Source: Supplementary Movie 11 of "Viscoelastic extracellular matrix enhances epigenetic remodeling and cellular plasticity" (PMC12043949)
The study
The authors culture primary ear fibroblasts from adult mice on RGD-coupled alginate gels of set stiffness and stress relaxation, and ask whether the viscoelasticity of the substrate affects the nucleus, chromatin and cell reprogramming.

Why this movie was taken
It is a fluorescence recovery after photobleaching (FRAP) test of a nuclear protein. Fibroblasts were transfected with GFP-tagged HP1α (green), a major component of heterochromatin, and grown on gels for 24 h. Three panels, one nucleus each, all on 2 kPa gels: left, elastic (covalent crosslinks, little relaxation); middle, slow relaxing (stress half time about 1000 s); right, fast relaxing (about 200 s). The white circle marks the bleached area, 1 µm across. Confocal imaging: per the methods, 7 pre-bleach images 0.74 s apart, a bleaching pulse, then 60 images 1 s apart. The printed label runs from 00:00 Pre-bleach to 00:59 Post-bleach; the clock appears to restart after the bleach. Scale bar 5 µm.

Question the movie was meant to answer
After bleaching, does HP1α-GFP fluorescence in the circle change over time, and does this differ between the three gels?

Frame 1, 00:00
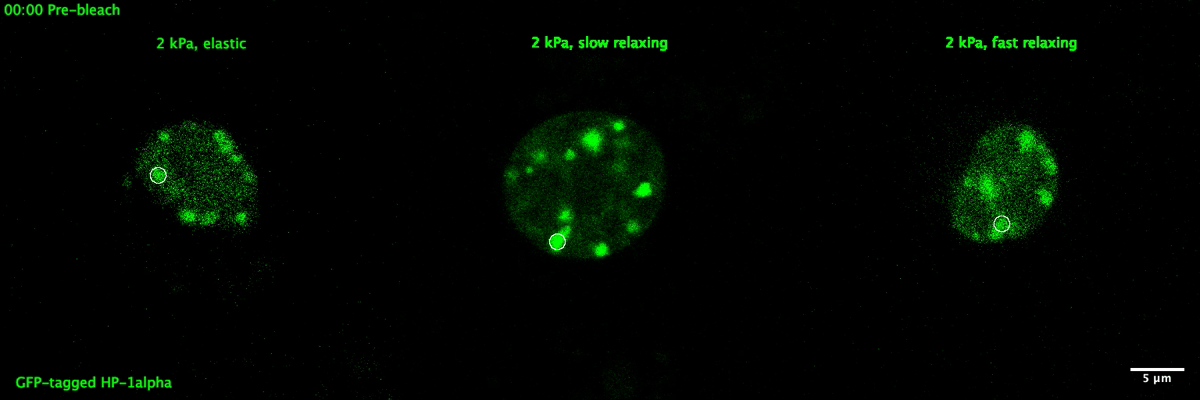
Each fibroblast nucleus holds HP1α in two connected pools: protein concentrated in heterochromatin and protein spread through the nucleoplasm. From other work, HP1α binds H3K9-methylated histones through its chromodomain, and dimerises and recruits partners through its chromoshadow domain. In mouse cells it gathers at chromocenters, where pericentromeric satellite repeats from several chromosomes cluster. This compaction looks stable, yet HP1α turns over quickly: in serum-starved mouse fibroblast-like cells, bleached heterochromatin regained GFP-HP1α with a half-time of about 11 s [PMC2701926].

The bleach will destroy GFP fluorescence in one small spot while leaving the protein in place, so any later return of signal must come from unbleached HP1α moving in. Its speed reports diffusion and unbinding, and any lasting deficit reports a tightly held fraction. The comparison asks whether gel stress relaxation, probably acting through adhesions, cytoskeleton and lamina, alters that exchange.

Before bleaching, all three nuclei show HP1α foci, probably chromocenters, over a dimmer nucleoplasmic pool, with many foci near the nuclear edge. Each target is itself such a focus. The slow-relaxing target is among its nucleus's brightest foci and reaches the display ceiling, so its full HP1α content is hidden. The elastic target is about four times as bright as its nucleoplasm, and the less sharply outlined fast-relaxing target about three times. With one nucleus per gel, differences in nuclear size and brightness could reflect expression level, focal plane or cell-to-cell variation rather than the substrate.

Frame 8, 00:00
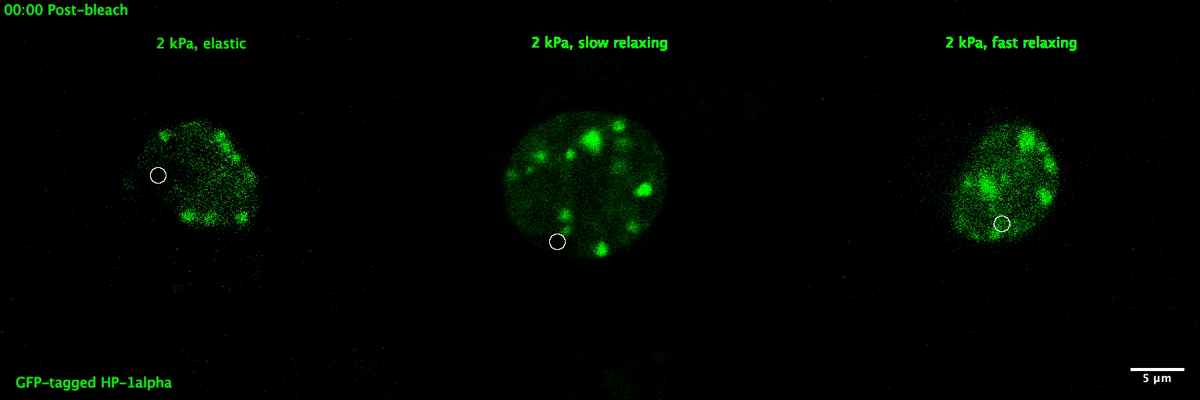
The heterochromatin in all three nuclei was stable before the pulse, with foci keeping their places over the few seconds recorded; the elastic and slow-relaxing nuclei lost under a tenth of their fluorescence, probably to imaging, and the fast-relaxing nucleus none. HP1α binding and release were therefore probably balanced. That makes the sudden loss at the target a bleach rather than focus disassembly: the GFP is destroyed, while HP1α and its methylated chromatin presumably remain.

The elastic and slow-relaxing targets both fall to 1-2% of their brightness. In the slow-relaxing nucleus the adjoining focus loses about two-fifths, while distant foci stay bright. In the elastic nucleus the dark zone is at least 4 µm across, and the nucleus loses about a quarter of its total label. Mobile HP1α may have been bleached while passing through the beam, or the beam itself may have reached further than the circle. The fast-relaxing target keeps about 55% of its brightness, and the focus at the nuclear edge beside it loses about 15%. That target was nearly as bright as the elastic one, so low HP1α content does not explain the shallow loss; replacement during the pulse or a weaker bleach could. Each recovery must be judged against its own starting depth, and none can be ranked yet.

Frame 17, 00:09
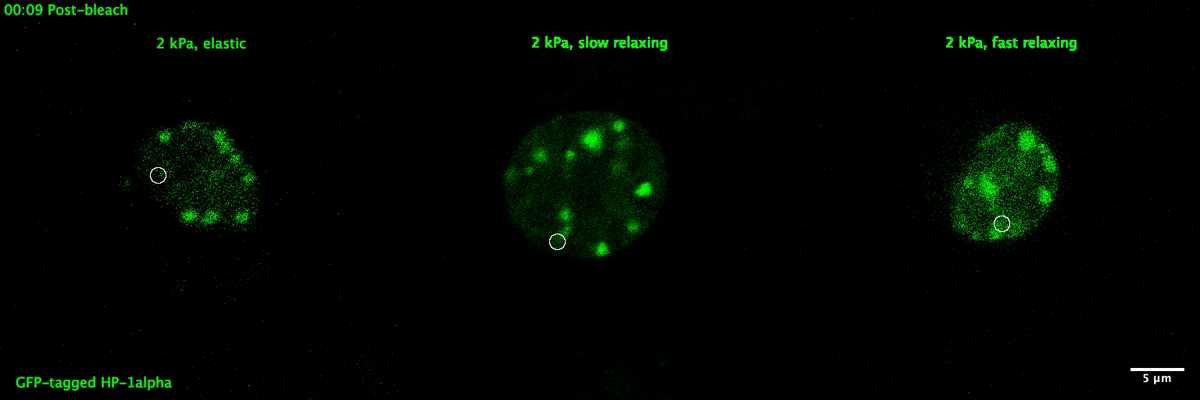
HP1α is already returning to the bleached chromocenter of the slow-relaxing nucleus, as labelled molecules arrive from the nucleoplasm and take sites that bleached molecules release. The target climbs from about 2% to 21% of its pre-bleach brightness in nine seconds and is now almost three times as bright as the nucleoplasm beside it. That contrast means the new signal is mostly bound protein, since free HP1α alone could not exceed its surroundings. Neighbouring foci keep their places, so the chromatin offering those sites has not moved. Unbinding of bleached molecules probably sets the pace.

In the elastic nucleus, HP1α is redistributing from the unbleached side. The nucleoplasm around the target rises from about a quarter to two-fifths of its pre-bleach level, while the opposite nucleoplasm falls by about a sixth. The whole nucleus loses only a few per cent, so movement explains most of this better than imaging loss does. Its target reaches about 12%, only slightly above the refilling nucleoplasm, so little rebinding shows yet.

The fast-relaxing target rises from about 55% to 63%, mostly in the first few seconds, a gain close to its frame-to-frame noise. The gels still cannot be ranked.

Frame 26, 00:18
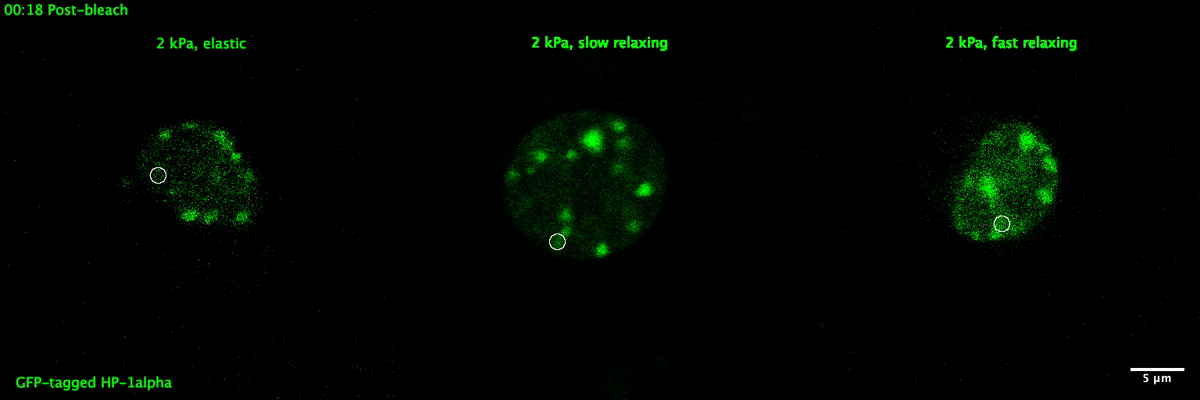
HP1α exchange continues at a slower pace in the two deeply bleached nuclei. The slow-relaxing target rises from about 21% to 31% of its pre-bleach brightness, roughly half the gain of the previous nine seconds, and now stands nearly four times above the adjacent nucleoplasm. A chromocenter is visibly regaining its label, while distant foci fade slightly, so the rise is not a change in overall brightness. Slowing is expected as bleached and labelled molecules approach balance, and a more tightly held fraction would add to it.

The elastic target gains more modestly, from about 12% to 17%, and begins to stand above its surroundings, which suggests some rebinding there too. The nucleoplasm on the bleached side has almost stopped filling, at about 45% of its original level against 65% on the opposite side. Freely diffusing protein should even out across a nucleus this small within seconds, so repeated brief binding to chromatin may be slowing HP1α's spread. A thin nuclear edge is not enough to explain it, because that side was only slightly dimmer before the bleach.

The fast-relaxing target does not change beyond noise. Its shallow bleach leaves little recovery to measure, so the gels still cannot be ranked.

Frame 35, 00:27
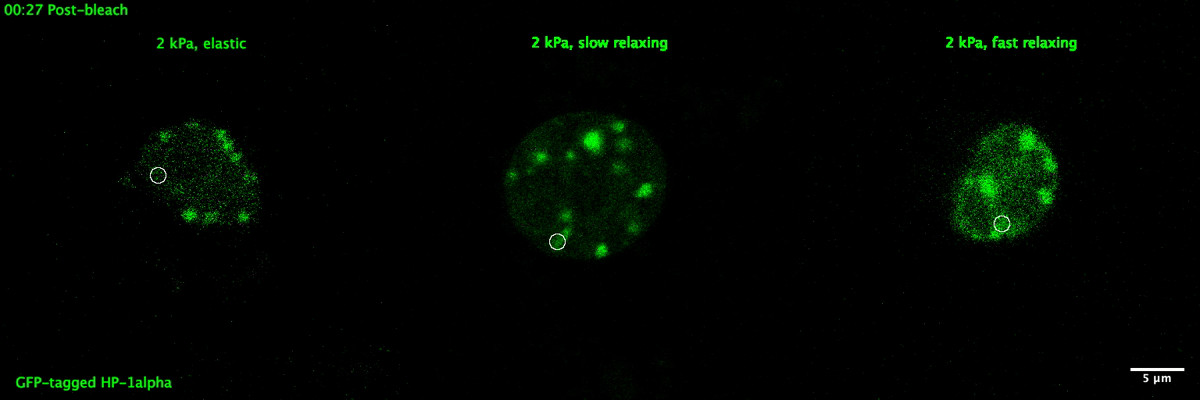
Labelled HP1α keeps accumulating at the slow-relaxing chromocenter, which rises from about 31% to 37% of its pre-bleach brightness between 18 and 27 seconds. It is now more than four times as bright as the nucleoplasm beside it and matches several of the dimmer untouched foci, though the brightest are still well above it. The bleached chromatin therefore still offers binding sites, and a large share of its HP1α has already been exchanged. The increments are shrinking, which fits gradual release of the remaining bleached molecules, with or without a tightly held part.

The elastic target also gains, from about 17% to 21%, and is now about twice as bright as its surroundings, so a faint focus is re-forming there as bound label returns. Its nucleus has less labelled protein to give, and both this nucleus and the slow-relaxing one keep losing fluorescence, probably to repeated imaging. That loss hides part of each recovery.

The fast-relaxing nucleus shows no such fading. Its target holds at about two-thirds of its pre-bleach level, twice the general nucleoplasm and somewhat above the dense band beside it, so it still contains bound HP1α. A substrate effect remains unproven.

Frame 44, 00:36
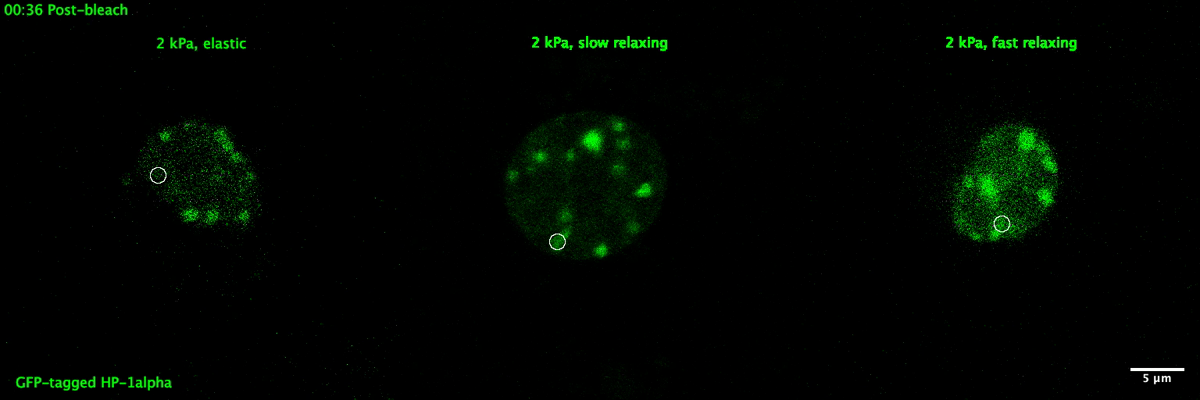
HP1α exchange at the slow-relaxing chromocenter is now nearly hidden by loss of label. Its target edges from about 37% to 39% of pre-bleach brightness, close to the noise, while the nucleus as a whole dims by about 9%. A bleached focus that holds or gains while the pool around it shrinks must still be taking in labelled HP1α, so relative to its nucleus the recovery continues. The neighbouring foci hold their positions, so the chromatin has probably not drifted out of the circle or focal plane. The slow approach suggests that some HP1α is released over tens of seconds, perhaps held by several contacts with methylated nucleosomes and partner proteins.

The elastic target stays at about a fifth of its former brightness but remains nearly twice as bright as the nucleoplasm around it, so some label is bound there. Its wide bleach removed about a quarter of all its labelled HP1α, so even complete mixing could not restore the original brightness. The fast-relaxing target shows no change beyond noise and stays above the neighbouring nucleoplasm. It probably reports a mixture of bound and free HP1α, after a much shallower bleach, so the gels still cannot be compared directly.

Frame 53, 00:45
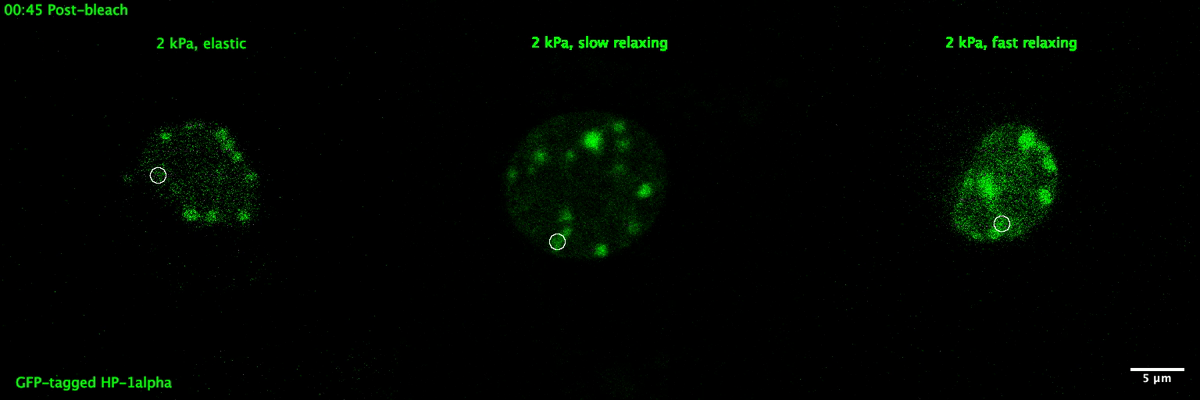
HP1α signal at the targets is close to flat in all three nuclei between 36 and 45 seconds, but a flat target does not mean that exchange has stopped. The slow-relaxing chromocenter stays at about 39% of its pre-bleach brightness while its nucleus dims by another 6%, and many untouched foci dim with it. Its share of the remaining label therefore still grows slightly. The partly bleached focus beside it has lost label along with the nucleus and stays dim, and both hold their places, so the heterochromatin itself appears intact. Exchange over tens of seconds could give this pattern, and an effectively immobile fraction is possible but not required.

The elastic target stays near a fifth of its former brightness, about twice its surroundings, within flicker. Few labelled molecules are left in that nucleus to supply it. The fast-relaxing target also holds steady, in a nucleus that is not fading, so its remaining deficit of about a third cannot be blamed on imaging loss. Three targets with different HP1α content and bleach depth still cannot show whether stress relaxation changes HP1α binding.

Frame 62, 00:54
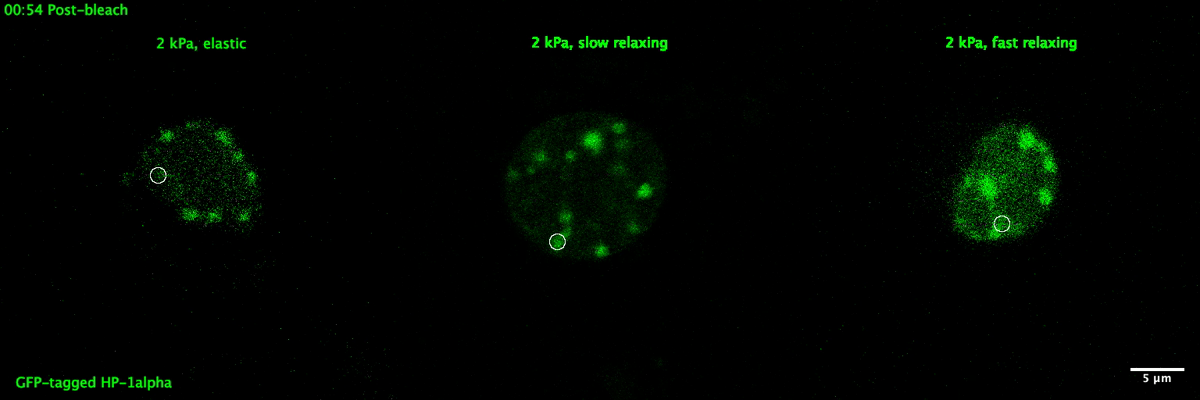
The slow-relaxing chromocenter takes up more labelled HP1α between 45 and 54 seconds, rising from about 39% to 44% of its pre-bleach brightness although its nucleus dims by about 7%. The rise is small but exceeds the flicker, and untouched foci do not share it as a group. The target is now brighter than most untouched foci in that plane, with only the three strongest clearly above it. Nearly a minute after the bleach, bleached HP1α is still being replaced, which argues against a largely immobile pool at this site. How much is truly locked cannot be read, because imaging keeps removing label.

The elastic target stays near 23%, about twice its surroundings, so it holds a weak focus rather than an empty spot. The nucleoplasm on its two sides has drawn much closer to the ratio seen before the bleach, so diffusion has nearly finished mixing the free pool.

In the fast-relaxing nucleus, the small focus at the nuclear edge persists beside the circle, while the target varies within flicker at about two-thirds of its former level. The heterochromatin stays in place while its HP1α is exchanged, but the three targets still allow no reliable ranking of the gels.

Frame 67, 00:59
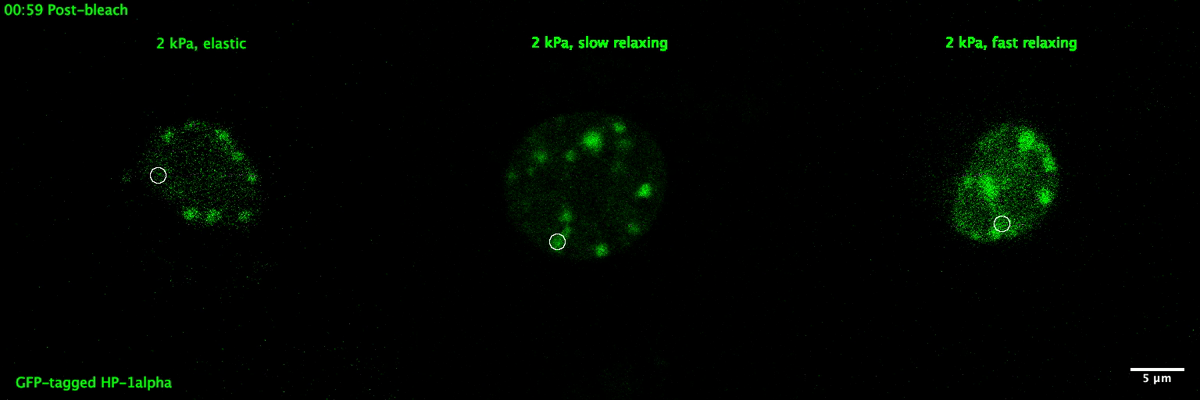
HP1α signal at the targets is level over the last five seconds, with no change beyond the flicker. The slow-relaxing chromocenter ends at about 43% of its pre-bleach brightness, in a nucleus that has lost over a third of its fluorescence since the pulse. It therefore holds far more of the surviving label than that figure suggests. The elastic target ends near 21%, still about twice its surroundings, in a nucleus that lost about a quarter of its label to the pulse and another quarter during imaging. The fast-relaxing target ends at about 63%, having started at about 55%.

In the fast-relaxing nucleus, a faint HP1α strand, unchanged since before the bleach, still runs from the central focus toward the target and the edge focus beside it. It borders a darker region and may be heterochromatin lining a nucleolus, so the target probably belongs to the same heterochromatin.

The recording ends with heterochromatin in place and HP1α turning over within it, but no evidence that stress relaxation sets the rate: the apparent recoveries do not follow the order of relaxation. Testing that needs matched targets in many nuclei, with recovery corrected for bleach depth and imaging loss.

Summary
HP1α in these nuclei is divided between heterochromatin foci, probably chromocenters, and a dimmer nucleoplasmic pool. From other work, HP1α turns over at heterochromatin within tens of seconds while the compartment persists; one study of serum-starved mouse cells gives a half-time near 11 s [PMC2701926]. Before the bleach, foci that kept their places suggest balanced binding and release. All three targets were foci. The pulse, at the clock restart, took the elastic and slow-relaxing targets to 1-2% of their brightness, cleared a zone at least 4 µm across in the elastic nucleus, and left the fast-relaxing target at about 55%.

By 00:09 the slow-relaxing chromocenter had regained about 21% of its pre-bleach brightness, and it kept rising, to 31% at 00:18, 37% at 00:27 and about 43% at 00:59. It gained while its nucleus faded, and ended brighter than most untouched foci in that plane. The elastic target rose more weakly, to about 21% by 00:27, and then stayed level at about twice its surroundings. Its nucleoplasm refilled from the unbleached side and had almost evened out by 00:54. The fast-relaxing target gained only about ten percentage points, mostly early. Foci elsewhere kept their places, so the heterochromatin stayed organised while its HP1α was exchanged.

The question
Yes, fluorescence in the circle changes over time. It clearly rises in the slow-relaxing nucleus, modestly in the elastic one and slightly in the fast-relaxing one. In display brightness, the targets regain about 42%, 22% and a quarter of what they lost, respectively. The elastic and slow-relaxing nuclei also fade by about 27% and 38% after the pulse, while the fast-relaxing one does not. Scaled to each whole nucleus, the final levels are about 80% of pre-bleach for slow-relaxing, 40% for elastic and 64% for fast-relaxing. The slow-relaxing values are probably too high, because that target reached the display ceiling before the bleach.

The recoveries therefore differ, but not in the order of stress relaxation, and the movie does not show that the gels cause the difference. There is one nucleus per gel, and targets differ in HP1α content, bleach depth and available label. The shallow loss in the fast-relaxing target may reflect replacement during the pulse or a weaker bleach.

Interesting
First, in the elastic nucleus, the nucleoplasm dims more after the pulse (about 40%) than the peripheral foci do (about 28%). Those foci may hold HP1α that exchanges slowly with the nucleoplasm. Confidence is low to moderate, because flow into the bleached zone also drains the nucleoplasm, and display settings can exaggerate losses in dim regions. Continuous bleaching of nucleoplasm, with an unbleached neighbour as control, would test this.

Second, the focus beside the slow-relaxing target lost about two-fifths of its signal in the pulse and then only faded with its nucleus, while the target next to it recovered strongly. The contrast is clear, but its cause is not: slower HP1α exchange or a small focal shift could explain it. In other work, half-bleached mouse chromocenters recovered without preferential internal mixing [PMC7163299]. Bleaching half of each focus would test that here, and a chromodomain mutant would test dependence on methylated histones.

Third, many foci lie at the nuclear edge and hold position to within about 0.3 µm for a minute, most strikingly in the elastic nucleus. They may be tethered to the lamina. Confidence is moderate for the position and low for tethering, since one optical plane can mislead. Three-dimensional imaging with lamin and satellite-DNA labels, plus lamin B receptor depletion, would test it.

